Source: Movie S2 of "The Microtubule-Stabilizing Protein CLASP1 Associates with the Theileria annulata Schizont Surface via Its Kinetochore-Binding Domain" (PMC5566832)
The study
Theileria annulata is a parasite that lives as a multinucleated schizont free in the cytoplasm of cattle leukocytes, transforms them, and associates with host microtubules. The authors ask how host microtubule-binding proteins behave in infected cells. CLASP1 is a microtubule-stabilizing protein of the plus-end-tracking family.

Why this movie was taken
It shows GFP-CLASP1 in living, unfixed infected cells, for comparison with uninfected bovine macrophages filmed separately. The cells are TaC12, a T. annulata-infected bovine macrophage line, transiently transfected with GFP-CLASP1. Green is GFP-CLASP1, the only fluorescence shown; no separate marker for microtubules, parasite, nucleus or cell outline is shown. Single panel, one image every second for 1 min; the printed clock runs from 0 to 60 sec. Scale bar 10 µm. The methods give time-lapse imaging on a Nikon TE2000E-PFS microscope with a 60× objective.

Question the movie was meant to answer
Where is GFP-CLASP1 in a living infected cell, and does its signal move or change over one minute?

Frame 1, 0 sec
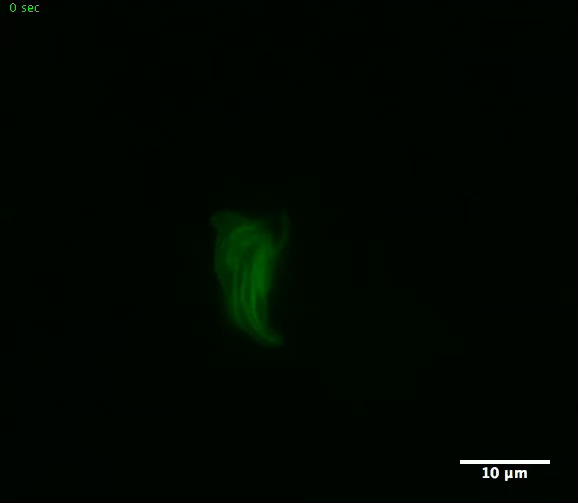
GFP-CLASP1 in this infected macrophage is concentrated on one compact, lobed body that is most likely the Theileria schizont, not the whole host cell. In other work on the same cell line, nearly all host CLASP1 is sequestered at the schizont surface throughout the cell cycle, and its kinetochore-binding domain is enough for that attachment [PMC6033098]. The body here is about 15 µm long, too small for a spread macrophage but within the range of schizonts labelled by that CLASP1 domain in the same study, about 9–17 µm long in cells well over 20 µm wide.

Several curved lines run lengthwise, arch at the broad end and meet at a tapered end, with darker elongated spaces between them; a small lobe and a thin curved process project from the broad end. A membrane coat looks brightest where folds are seen edge-on, so many lines are probably the margins of schizont lobes. Host microtubules form stable bundles along this surface [PMC7002307], so some lines, and the process, could instead be CLASP1-coated microtubules. Strong overexpression can also make GFP-CLASP coat and bundle microtubules [PMC6373834]. With no parasite or tubulin marker, one frame cannot separate these.

The minute ahead tests how stable this arrangement is: plus-end comets should visibly advance, whereas CLASP1 anchored to the schizont should keep the body's outline.

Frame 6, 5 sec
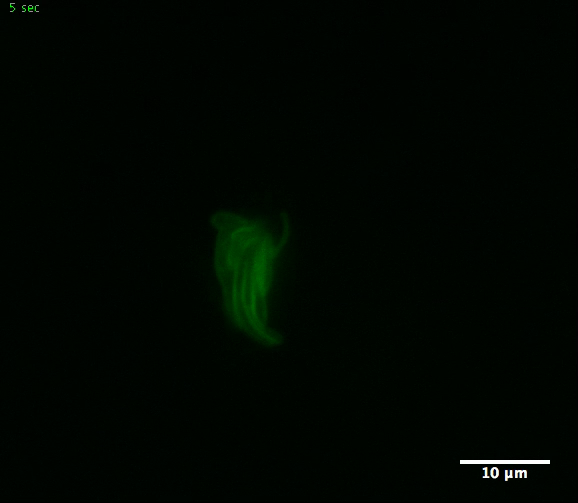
CLASP1 holds its pattern on the schizont-like body over these five seconds, as expected for protein anchored to a surface rather than carried on growing tips. The lengthwise lines, the arch, the lobe, the tapered end and the side process all keep their course and place, and total signal falls by only about 3%. The lines look crisper, but since they have not moved this is probably image quality, not new CLASP1 binding.

In other animal cells, growing plus ends commonly advance about 0.1–0.3 µm per second, so a free tip could have covered 0.5–1.5 µm. No bright spot does so here, but a comet much fainter than the coated body beneath it would be lost. Plus ends have been seen tracking along the schizont surface with EB1-GFP [PMC3649978], so hidden growth is a real possibility. A steady pattern also does not mean fixed molecules: CLASP1 could exchange on the surface while the total stays constant.

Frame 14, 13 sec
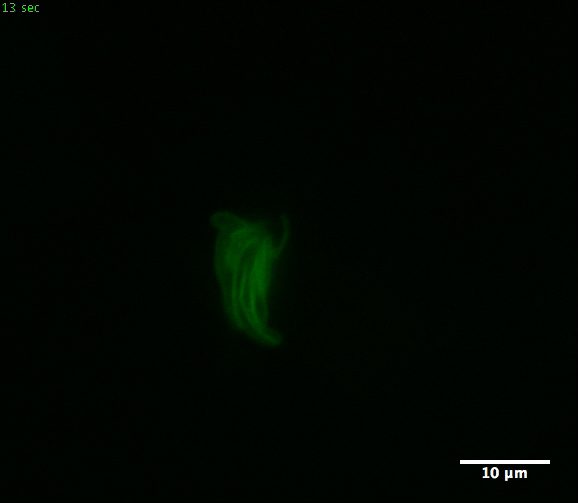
The CLASP1-coated body now changes slightly inside an outline that holds. The dark space between the middle line and the broad bright mass opens in its upper part, with its margin continuing into the arch, while the lines themselves stay within a few tenths of a micrometre of their course. If the lines are lobe margins, a cleft between neighbouring lobes or folds of the schizont is opening or coming into focus; if they are microtubules, they are bowing apart. A small focus change could give part of the same effect.

The lobe at the broad end shows a rim around a dimmer interior, which fits a coat around a rounded lobe of the parasite better than a solid fibre. The rest of the body has not shifted measurably, so this is local reshaping, not drift.

No GFP-CLASP1 comet is resolved, though a free tip could have covered about 1–2 µm. CLASP1 therefore looks attached to a persistent structure that can flex.

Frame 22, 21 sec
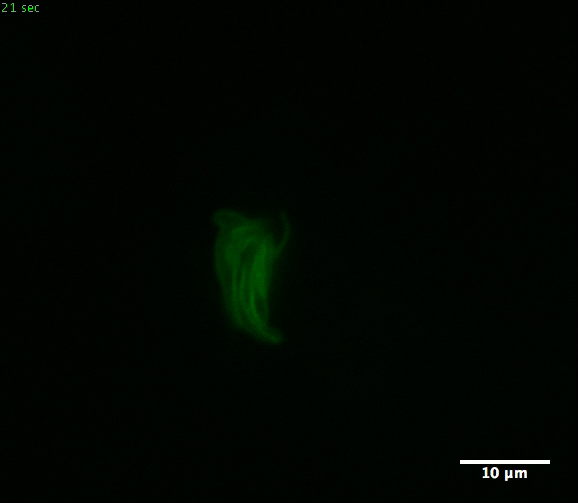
The whole CLASP1-coated body begins to slide, moving roughly 0.2 µm toward its broad end since 13 seconds while keeping its internal layout. Lobe, arch and tapered end go together, so this is displacement of one connected object, probably the schizont being shifted in the host cytoplasm, though drift of the cell or stage would look the same.

Within it, the upper part of the dark space deepens and the top of the middle line becomes less distinct; lower down the line persists. That fits a cleft opening or tilting out of focus better than loss of CLASP1. The junction of two lines near the tapered end brightens by about a tenth around 15–20 seconds without travelling, so it is probably overlap or focus rather than a comet. Signal is down about 11% from the start, in line with bleaching.

The side process keeps its curve and approximate length. No comet is resolved, so stable attachment to a surface, or to microtubules lying on it, remains the better explanation.

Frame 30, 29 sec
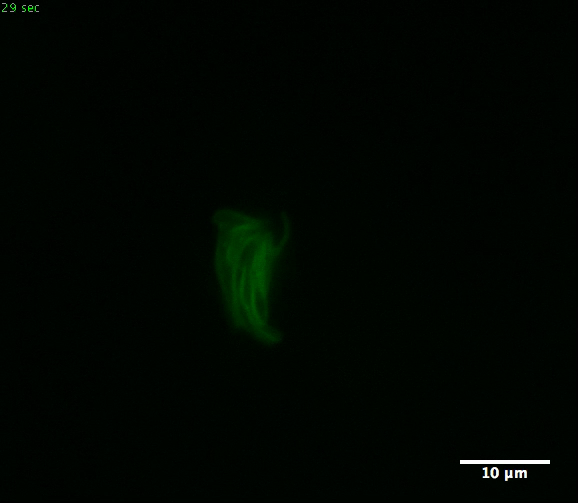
The CLASP1-coated body keeps moving slowly toward its broad end, about 0.1 µm more since 21 seconds, and its internal lines travel with it. The middle line's lower stretch now stands out more strongly, and the dark space beside it stays open up to the arch. The line gains contrast along its length without a tip running along it, so an existing fold margin or coated bundle has probably turned or come into focus. Growth of a new microtubule is less likely, although a free end could cover about 1–2.5 µm in this time.

The side process keeps its length and curve, and the tapered end softens slightly. Overall signal is about 15% below the start and falls smoothly, which fits bleaching better than CLASP1 release. The dark spaces are bordered by continuous label, as the interiors of schizont lobes or clefts between them would be, but no marker here confirms that.

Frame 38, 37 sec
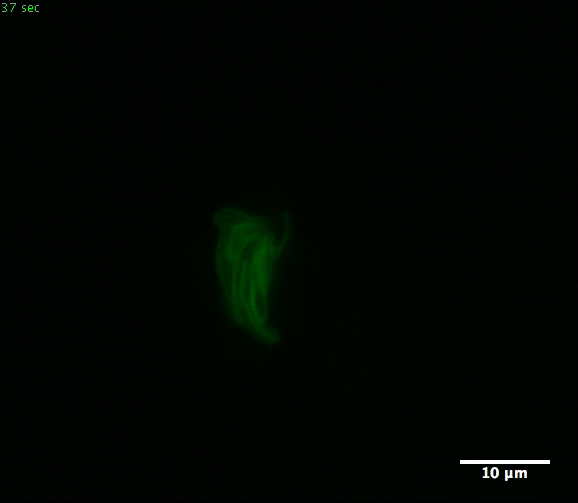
The CLASP1-coated body has shifted as a unit, now about 0.4 µm toward its broad end compared with 13 seconds, at only about 0.02 µm per second. That is about five to fifteen times slower than typical plus-end growth. The tapered end sits farther back mainly because of this shared shift, so it is not a separate retraction. Slow movement of the schizont in the host cytoplasm, for example through its microtubule attachments, would do this; drift of cell or stage cannot be excluded.

Smaller local changes are superimposed. The dark space narrows by 0.1–0.2 µm in its upper part as the bright mass edges into it, while the slit nearer the tapered end stays open. The lobe at the broad end becomes fuller on the side facing the process by roughly 0.3 µm, the clearest change in shape so far, which could be a lobe of the parasite bulging or turning.

The side process keeps its curve and length, and no comet is seen along it. Because it stands clear of the bright body, a bright growing end there should be the easiest to see.

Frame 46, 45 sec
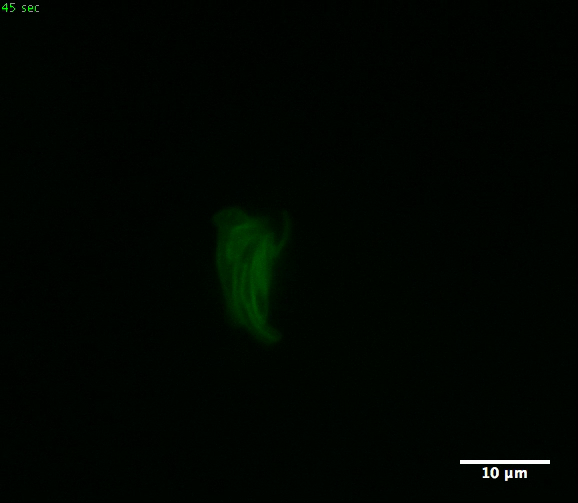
The CLASP1-coated body comes to rest: its shift toward the broad end stops, and the tapered end stays where it was at 37 seconds. Two inner lines still run side by side toward that end, the upper dark space stays narrow and the lower slit open, so the coat keeps its architecture after being displaced.

The lobe at the broad end is the part still changing. It rises from rounded to taller and more angular while the neighbouring arch hardly alters. Local bulging or turning of one schizont lobe would fit, and a tilt in depth could contribute.

The side process keeps its length, and no comet is resolved there or at the tip, although a free end could have covered about 1–2.5 µm. Signal has fallen by nearly a quarter without loss of any line, again as expected from bleaching. How fast individual CLASP1 molecules exchange on the surface remains untested.

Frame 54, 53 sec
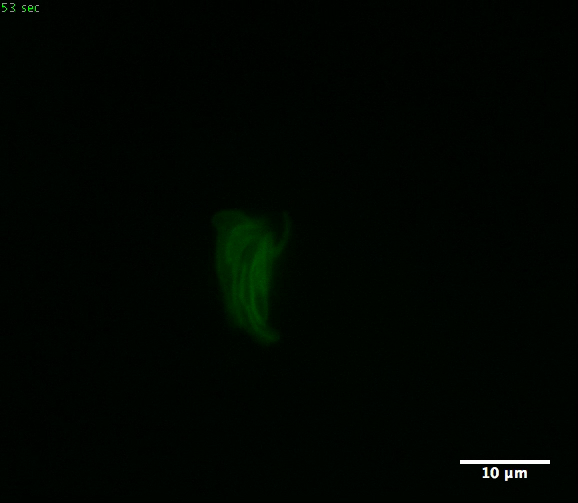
The inner edge of the broad bright mass now resolves into a continuous bowed line. Its lower stretch was already distinct beside the slit near the tapered end; around 49 seconds its upper stretch also separates from the mass, so the slit behind it lengthens. It clears along this stretch almost at once, with no bright tip running up it, so an existing fold margin of the schizont, or a coated microtubule bundle lying on it, probably tilted or came into focus. Growth of a new microtubule is less likely.

The lobe at the broad end flattens again by about a quarter of a micrometre, and the body as a whole eases back by about 0.1 µm. The changes are therefore partly reversible, as in a flexible object being nudged within the cytoplasm rather than one being rebuilt.

The side process keeps its length, and GFP-CLASP1 still marks the whole body without a resolvable comet.

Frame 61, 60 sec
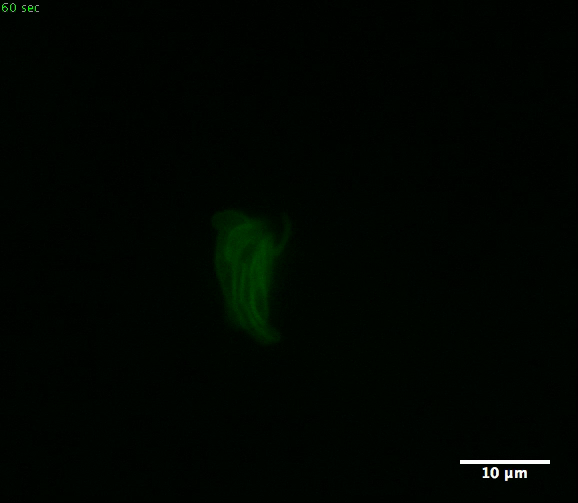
The CLASP1-coated body ends the minute with the architecture it began with. The bowed line softens in its upper stretch, yet it remains separable from the broad mass, and the slit behind it near the tapered end stays open; the two inner lines and the arch also persist. The lobe is rounded again, and the side process dims without clearly shortening. Over the minute the body, the process and the lobe each lose roughly a quarter to a third of their signal, a shared loss that points to bleaching.

A free plus end growing steadily could have covered 6–18 µm, about the length of this body, yet no comet is resolved. Uninfected macrophages in the companion movie show small GFP-CLASP1 spots moving through the cytoplasm, so the infected cell's pattern is clearly different. The host cytoplasm here is extremely dim beside the body, however, so faint comets there would be missed.

GFP-CLASP1 is thus held on one compact, slightly mobile structure, most likely the schizont surface. Microtubules along that surface may contribute some of the lines, and molecular exchange remains untested.

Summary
In uninfected macrophages, GFP-CLASP1 rides on growing microtubule plus ends. In this infected macrophage it is instead concentrated on one compact, lobed body about 15 µm long, most likely the Theileria schizont. Very dim signal, visible only with strong contrast, extends around it over roughly 30 µm, as expected if the body lies inside a much larger host cell. Other work found nearly all CLASP1 sequestered at the schizont surface in this cell line, bound through its kinetochore-binding domain [PMC6033098].

Bright lines arch at the broad end and meet at the tapered end, with darker spaces between them. They are probably lobe margins or folds of the coated surface, perhaps together with host microtubules lying along it. This layout persists from 0 to 60 sec. The body slides about 0.4 µm toward its broad end between 13 and 37 sec, rests, then eases back by about 0.1 µm. Local changes are small: a dark cleft opens by 13 sec, the lobe becomes fuller by 37 sec and taller at 45 sec, and a bowed line separates from the bright mass around 49–53 sec. Signal falls smoothly by about a third, probably from bleaching.

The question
The movie answers where the signal is: GFP-CLASP1 is strongly concentrated on a single intracellular body, with very little in the surrounding cytoplasm. Identifying that body as the schizont rests on its size, its lobed shape, its resemblance to schizonts labelled by the parasite-binding CLASP1 fragment in a companion movie, and other work; no parasite marker is shown here. The pattern hardly changes over one minute beyond slow displacement, slight flexing and dimming.

No plus-end comet is resolved, although a steadily growing end could have travelled 6–18 µm, whereas moving spots are evident in the companion movie of uninfected cells. Comets in the dim cytoplasm, or faint ones over the bright body, remain possible. The difference fits recruitment of CLASP1 to the parasite. High expression can also coat and bundle microtubules [PMC6373834], so this cell alone does not exclude a contribution from overexpression.

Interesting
First, the lines may be coated folds of the schizont, host microtubules, or both. The paper's fixed-cell movie shows CLASP1 along closed outlines of parasite lobes, and the CLASP1 fragment gives similar streaks, which favours the surface. Microtubule bundles also lie along schizonts [PMC7002307]. Moderate confidence; tubulin and p104 markers, before and after nocodazole, would test it.

Second, the body moves slowly as a unit (13–37 sec) and partly returns. Host motors or microtubules could shift the schizont, but stage or cell drift would look alike. I am confident of the displacement, not of its cause. A nuclear or substrate reference marker, with and without dynein inhibition, would help.

Third, the lobe at the broad end changes shape most (37–53 sec). It could be a parasite lobe bulging or turning. Low confidence because focus may contribute; rapid z-stacks with a schizont membrane marker would show which. Photobleaching one lobe would also reveal whether its CLASP1 is fixed or exchanging.

